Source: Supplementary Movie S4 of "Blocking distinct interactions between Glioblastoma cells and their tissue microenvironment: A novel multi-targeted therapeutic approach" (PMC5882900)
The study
The authors grow patient-derived glioblastoma cells either as floating clusters of tumour-initiating cells or as adherent differentiated cells. They test two drugs: Disulfiram (DIS), used to inhibit NF-κB signalling and through it cell-substrate contacts, and Carbenoxolone (CBX), used as a gap junction inhibitor.

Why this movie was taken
It is one of a set of four time-lapse movies of adherent differentiated G40 cells (G40-Dif): vehicle (S1), DIS alone (S2), CBX alone (S3) and both drugs together (S4, this one). For these cells the text gives 1 µM DIS and 160 µM CBX as the combination; no dose is printed in the frames shown. The image is a single greyscale transmitted-light field that looks like phase contrast, with no fluorescent marker. Pictures were taken every 10 min for 48 h (288 frames). The frames shown have no printed clock or scale bar.

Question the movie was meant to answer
What, if anything, happens to the shape, spreading and attachment of the cells, and to their contacts with one another, over 48 h with both drugs present?

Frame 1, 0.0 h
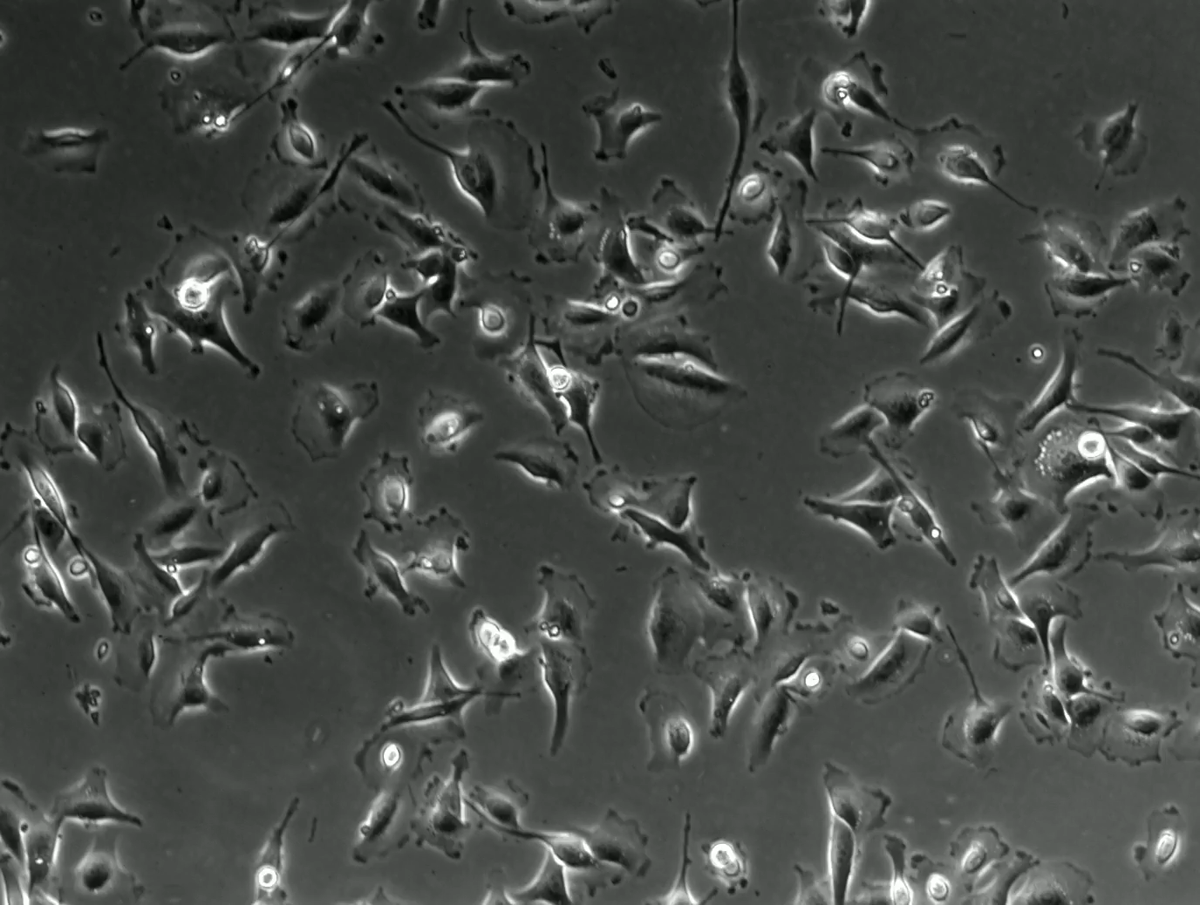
These differentiated glioblastoma cells live by gripping the surface beneath them. Integrin adhesions, pulled on by actin and myosin, hold each cell flat, while actin polymerisation pushes thin lamellae outward and a trailing process is drawn in behind. Where neighbours touch, connexin channels can link their cytoplasms. Disulfiram is meant to weaken the grip on the substrate by inhibiting NF-κB, and carbenoxolone to close the channels. Both drugs have other targets, and phase contrast shows shape and contact but not channel function or NF-κB activity.

At the start most cells are firmly attached. Many have broad, thin lamellae with scalloped margins ending in small dark tips, probably points where the edge is anchored or ruffling, and others are spindle-shaped or carry one long tail, as polarised, migrating cells do. The culture is sub-confluent: cells touch in loose clusters, overlapping or meeting through processes, with bare substrate between, so they have room to spread or retract.

A minority are rounded and bright, because thicker cells refract more light; these could be dividing, poorly attached or dying, and one frame cannot tell. How long the drugs had been present is not stated, so this is a reference state, not necessarily an untreated one.

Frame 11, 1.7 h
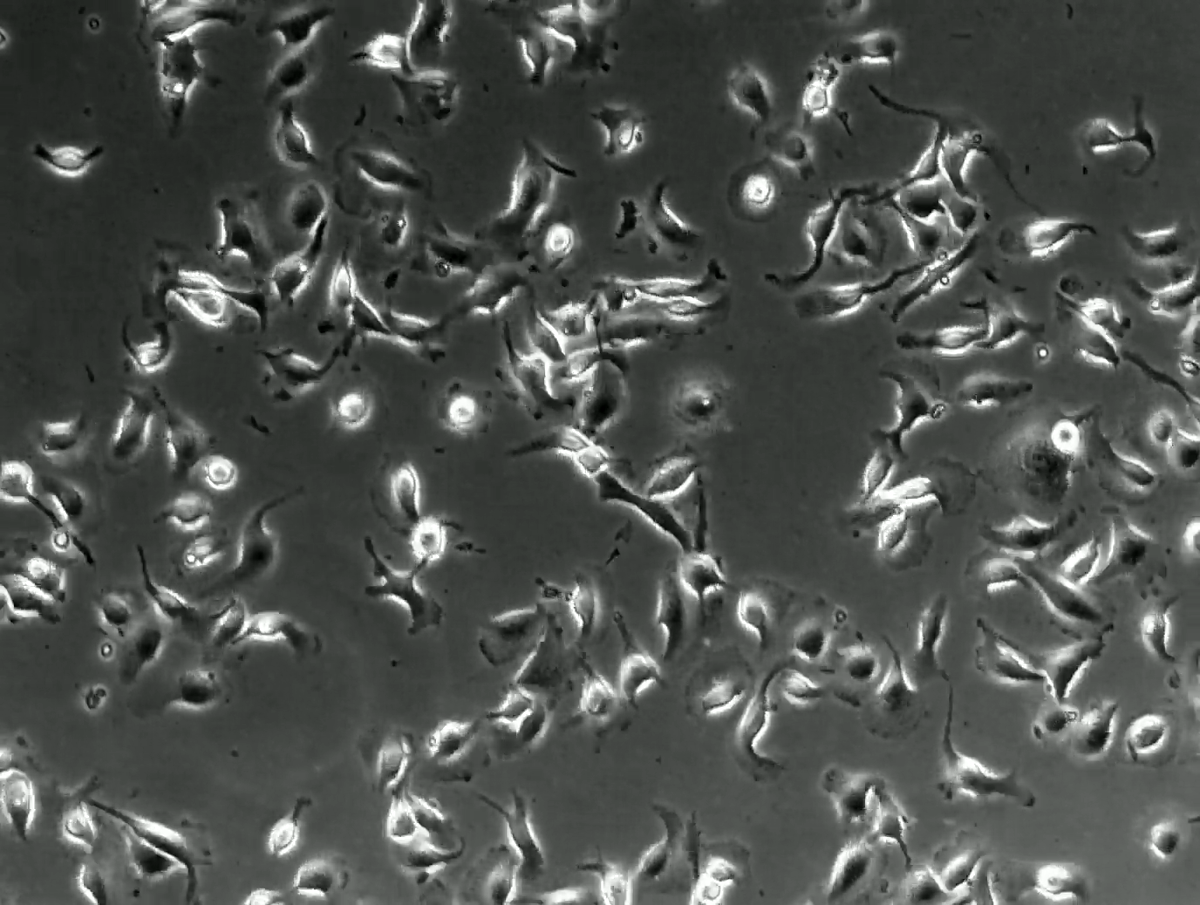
The cells are losing their spread, probably because contractile tension now exceeds the hold of their adhesions. Spreading still works at first: a bright, two-lobed pair, probably daughters just after division, separates and flattens within about 20 min. Single cells already draw in by 0.3-0.5 h, and by about 0.8 h retraction is spreading through the culture. An isolated cell draws in a wide skirt and ends as a bright, thick disc, and others become arched, with concave edges slung between the few anchor points that still hold. Small dark pieces remain on the bare substrate, probably membrane or adhesion remnants torn off as edges withdrew.

Neighbours have not simply separated: many still touch, and some are strung together by narrow cords where broad margins once lay.

This onset seems fast for lost NF-κB-dependent gene expression alone, so a quicker effect on actomyosin, adhesions or cell stress is plausible. Disturbance from handling explains it less well, because cells given vehicle, Disulfiram alone or Carbenoxolone alone stay largely spread over the same interval in the companion movies. That points to the combination without showing how it acts. Rounding is not proof of death, and most cells remain attached.

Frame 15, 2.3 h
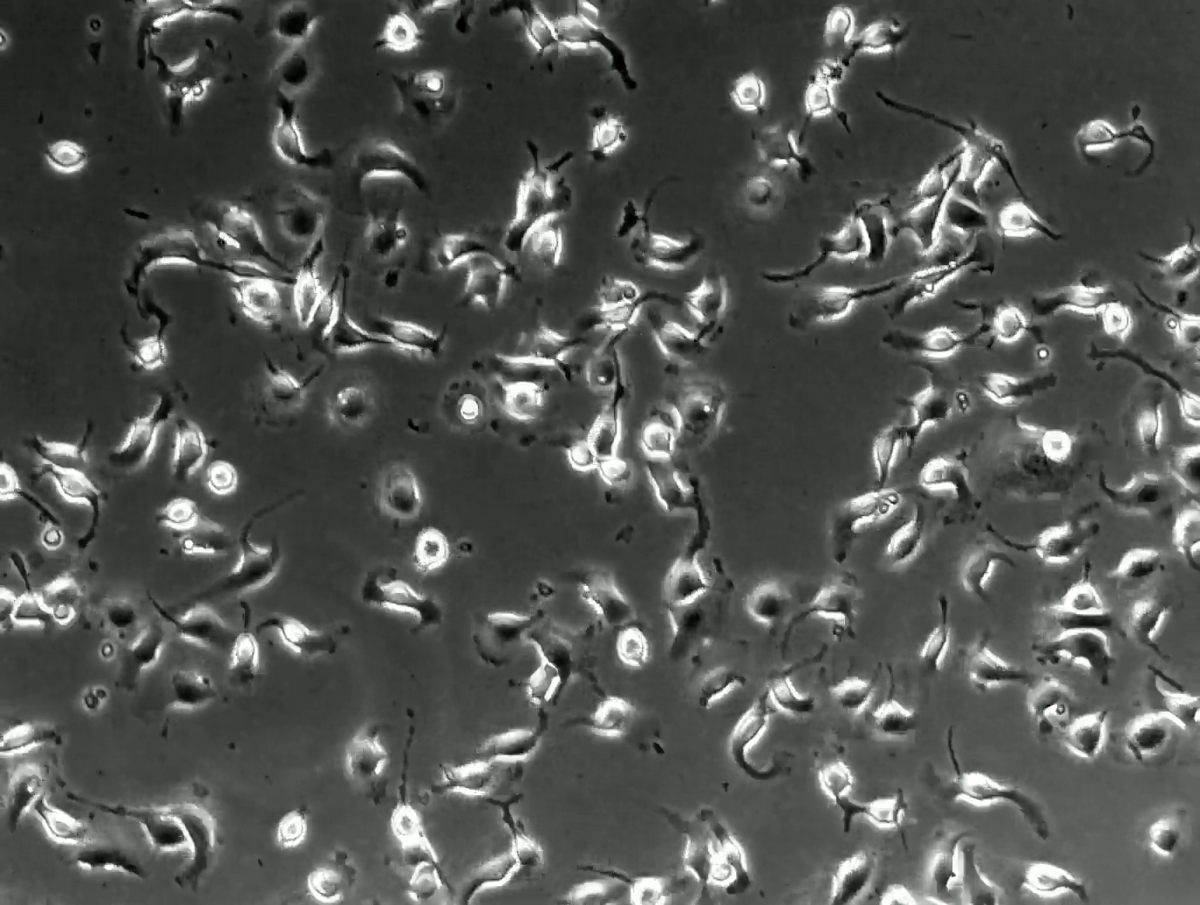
The retraction now takes apart some of the connections between cells, as contractile tension pulls on contacts with less spread cytoplasm to anchor them. An angular cell joined to a bright rounded neighbour by a thin process loses that link by about 2.0 h and shortens into a compact arch. A cord of cells below the central cluster also breaks by about 2.2 h, leaving the freed partners thicker and rounder. Many other groups stay joined, so contact is lost selectively, and this says nothing about channel closure.

Anchorage is failing at single points too: an isolated cell held by two tapered ends gives up both and becomes a small disc.

A few rounded cells take a different course, turning dull and grey with blurred margins while staying in place. This could mean a leaking membrane and early death, since dry mass escapes and refraction falls, but flattening could also dim them. If they re-extend lamellae, the death reading fails.

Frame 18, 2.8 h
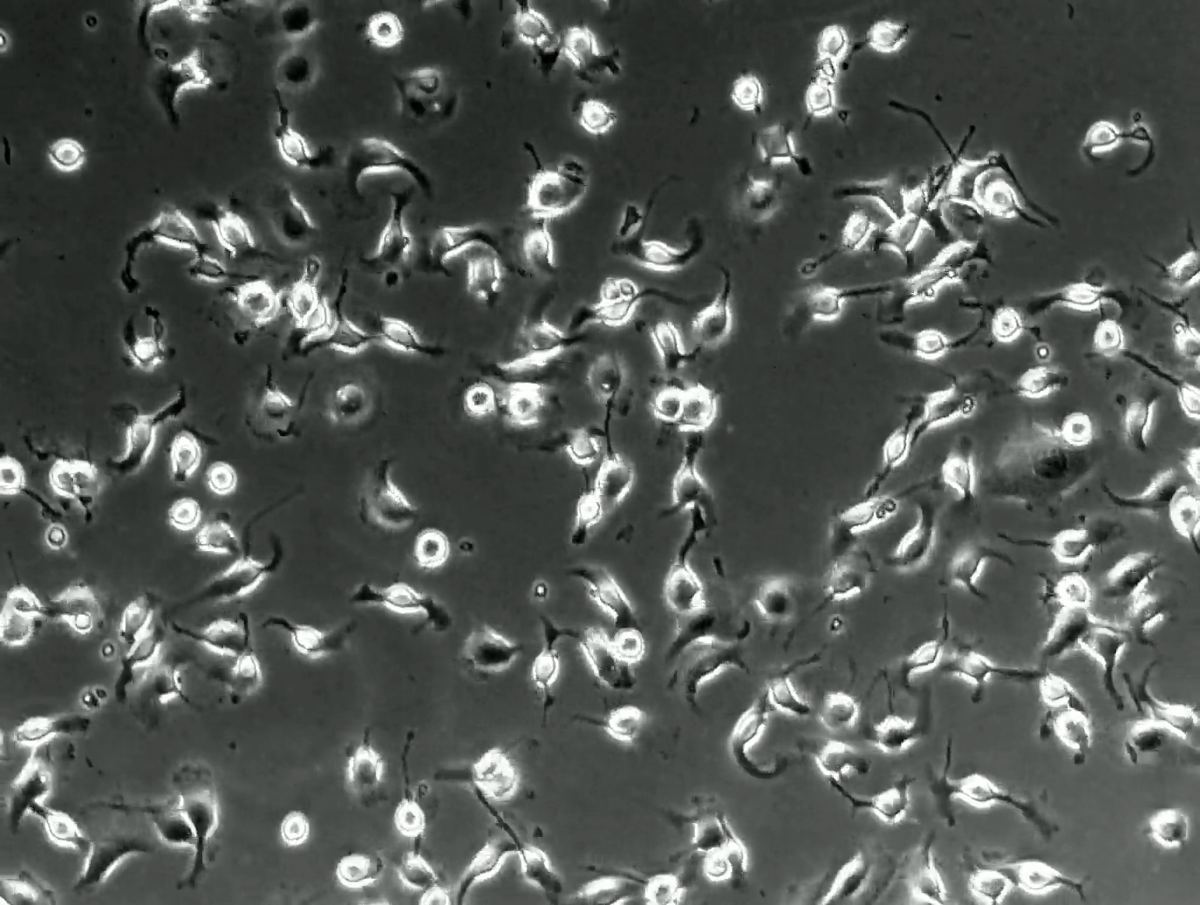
The contraction continues, and more cells that still had a spread skirt now give it up. Near the centre, a flat cell beside a bright rounded one draws in its margin by about 2.7 h, leaving two tight discs still pressed together. Both were there beforehand, so this is not a division. Contraction can therefore strip a cell's hold on the substrate while its contact with a neighbour survives.

Long processes behave differently. One tail from the upper-right cluster shortens and ends in a small bead, probably cytoplasm collecting as the tip detaches. A cord in the lower centre breaks between about 2.5 and 2.7 h, and the cell below it rounds up, while the chain under the disc pair only thins.

The response is uneven: one very large cell stays broad. Some dull cells become angular or spindle-shaped, so dullness alone is a weaker sign of death than I suggested; others remain round and unchanged, and their state is open.

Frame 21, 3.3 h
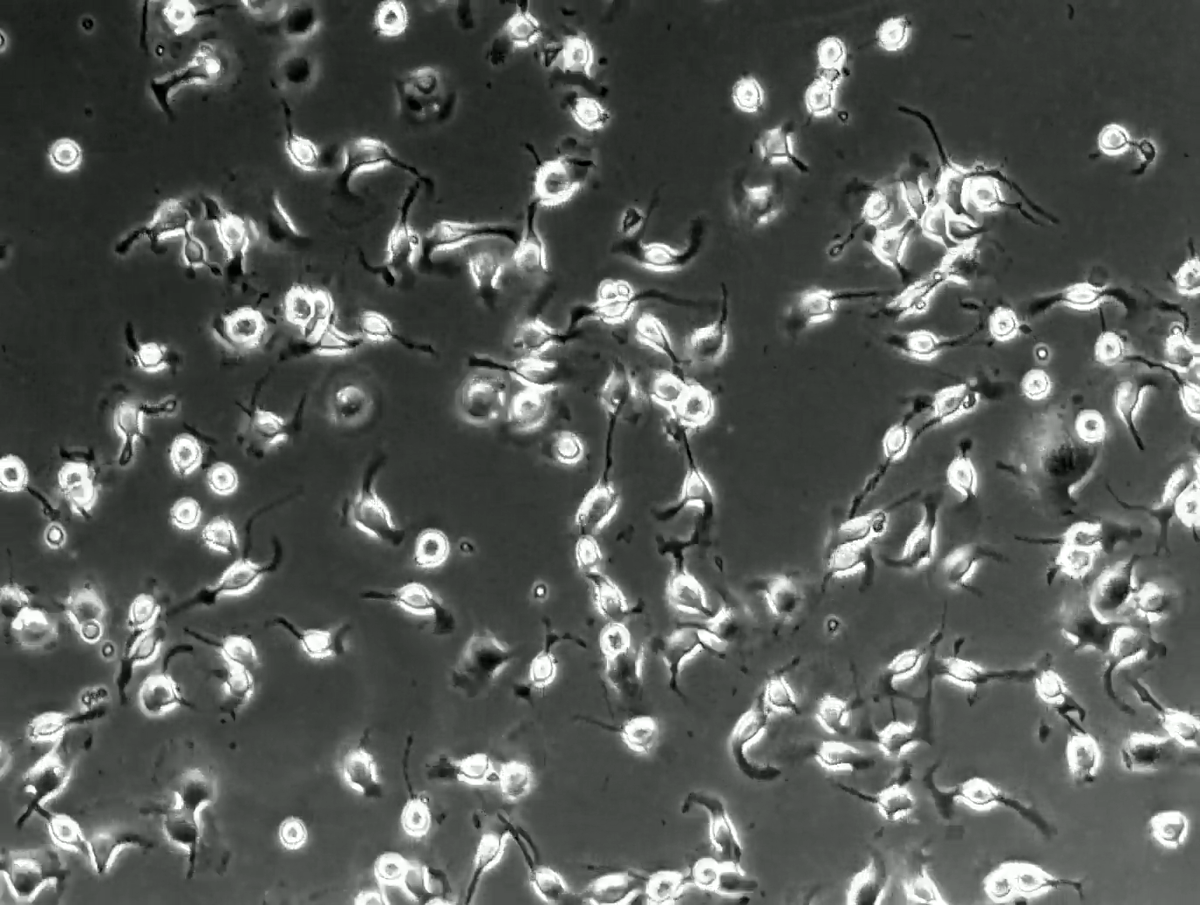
Some cells that had already rounded now probably flatten again, so the retraction is not a one-way collapse: adhesion and actin-driven spreading still compete with contraction. One compact, refractile cell left of the centre, pressed against another, widens by 3.0 h and turns dull and grainy by 3.2 h, its outline growing to roughly one and a half times its earlier width with a smooth edge. A sphere swelling that much would gain more than threefold in volume within about half an hour, so flattening onto the substrate is more likely than water entering a dying cell, though a membrane-exclusion dye would be needed to settle it. The round, dull cell to its left has the same look, a thicker centre inside a thin rim, and stays unchanged. A joined pair at the left edge blurs similarly.

Contraction continues elsewhere. The very large cell that had held out begins drawing in its margin, and a spread cell at lower left collapses into a small arch. Contacts are also rearranged rather than only lost: below the centre, one cell slides away from its partner's side toward the cell below, leaving a beaded chain, probably pulled by tension along their processes.

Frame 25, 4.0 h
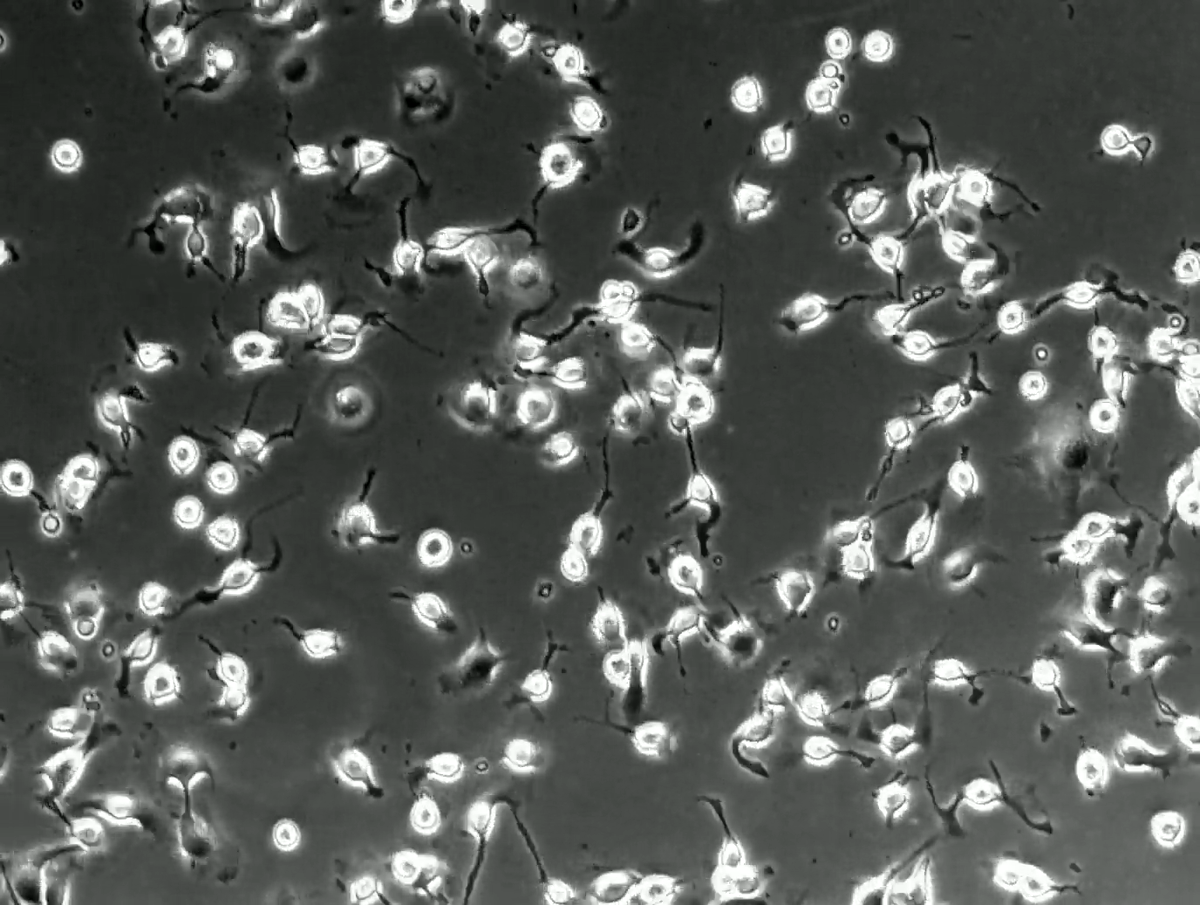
Tension keeps breaking some contacts and tightening others. The vertical chain below the centre snaps at about 3.7 h between its second and third cells, and the two halves draw apart, each still a joined pair. A touching pair near the bottom also separates, leaving a small remnant between. By contrast, a cell left of centre pulls its body against its neighbour, its tail thinned to a thread still stuck to the substrate.

Another cell, at the end of a spread bar-shaped neighbour, goes from bright and angular to a blurred, dull, round form by 3.7 h and stays that way; flattening, swelling or lifting out of focus would all fit.

The dull cell left of centre favours flattening: by 3.8-4.0 h it is brighter and angular, with an uneven rim and small dark feet, and the blurred left-edge pair sharpens, with processes visible. These cells are probably gripping the substrate again rather than lysing. The isolated dull cell to the left remains unchanged, most likely a thick centre on a thin, round rim.

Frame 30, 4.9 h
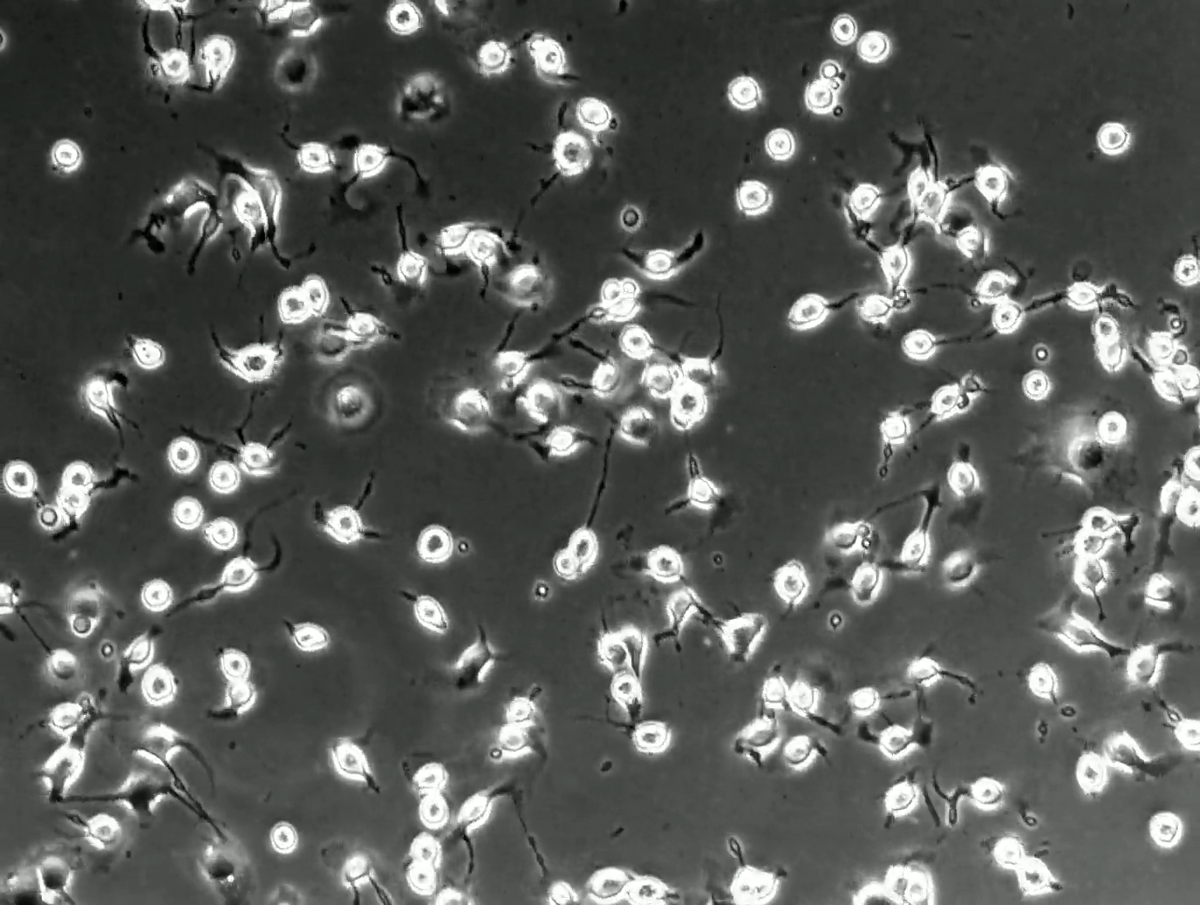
Contraction goes on, but a minority of cells now probably shift to renewed protrusion, so not all have lost the ability to build an edge and grip. At lower left, an arched cell stretches into an angular body with long, taut processes, starting by about 4.2 h. A triangular cell below the centre becomes clearly outlined, and its neighbour above spreads its lower tail into a small fan by 4.5 h. These cells must still form some adhesions and drive actin-based protrusion or pulling.

That same neighbour loses its last cord to the central cluster: the link thins, then breaks between 4.7 and 4.9 h, leaving a short beaded stub. Nearby, a joined pair keeps its long thread to the cluster. Several cells at upper right withdraw their remaining processes and end as smooth discs.

Contacts also form: in the lower centre, two separate cells close their gap by about 4.5 h, probably drawn together by traction. Isolated discs barely move, and the isolated dull cell keeps its thin round rim.

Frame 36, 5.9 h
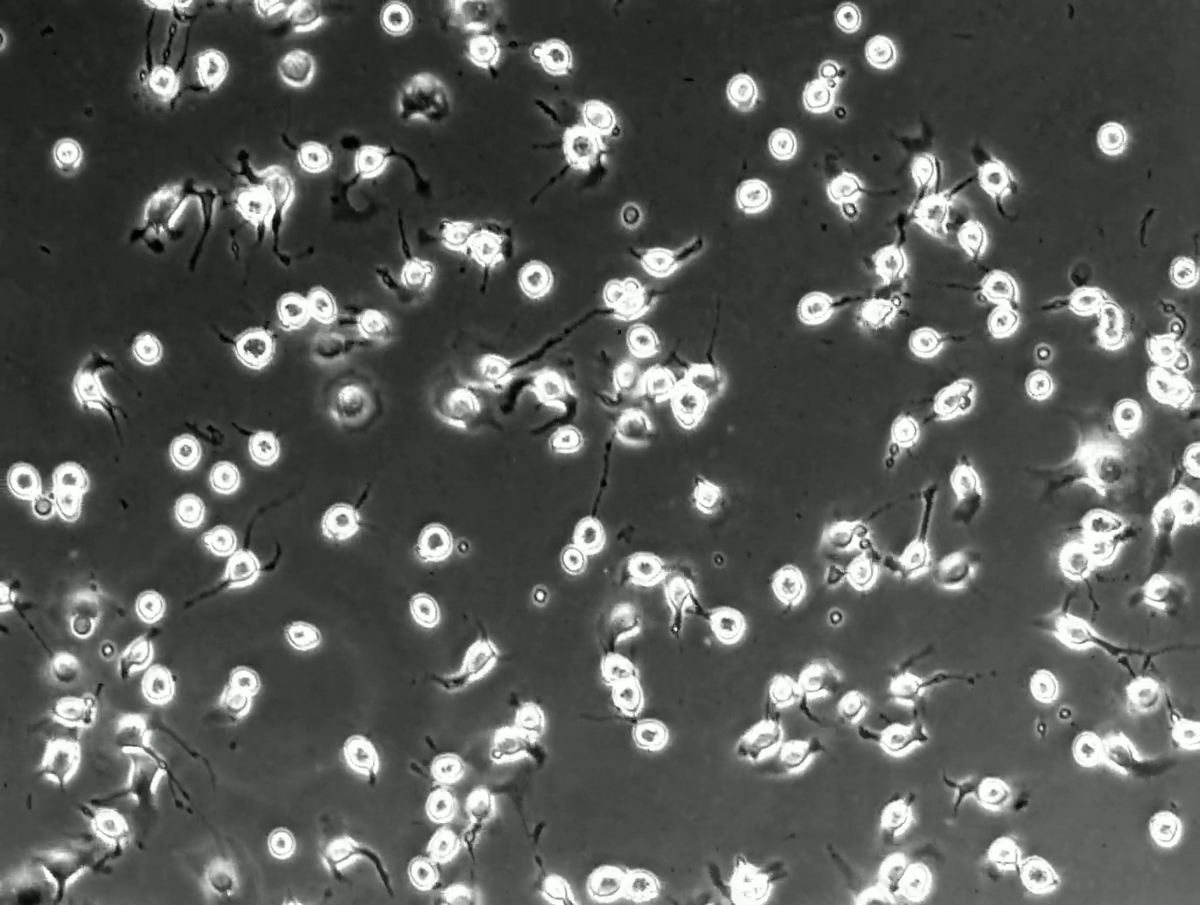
The balance tips back toward contraction: the renewed protrusion I described at 4.9 h was short-lived in two of the cells. The triangular cell below the centre becomes a disc by about 5.4 h, and the stretched lower-left cell collapses into a narrow body. Their new edges probably never matured into adhesions able to resist actomyosin tension. Small star-shaped cells left of centre likewise lose most of their processes, some leaving dark remnants on the substrate.

Edge-building has not stopped everywhere. A central-cluster cell bears a thick, dark, curved process by about 5.4 h, and an arched cell lower down lengthens a tail. The joined pair keeps its thread to the cluster while its bodies become more distinctly rounded, so cell bodies can contract while a tether holds.

A blurred cell above the cluster becomes a crisp, refractile disc by about 5.4 h, further weakening dullness as a sign of death. The isolated dull cell still keeps its thin round rim; another dull cell near the top becomes a grainy sphere, its viability unresolved.

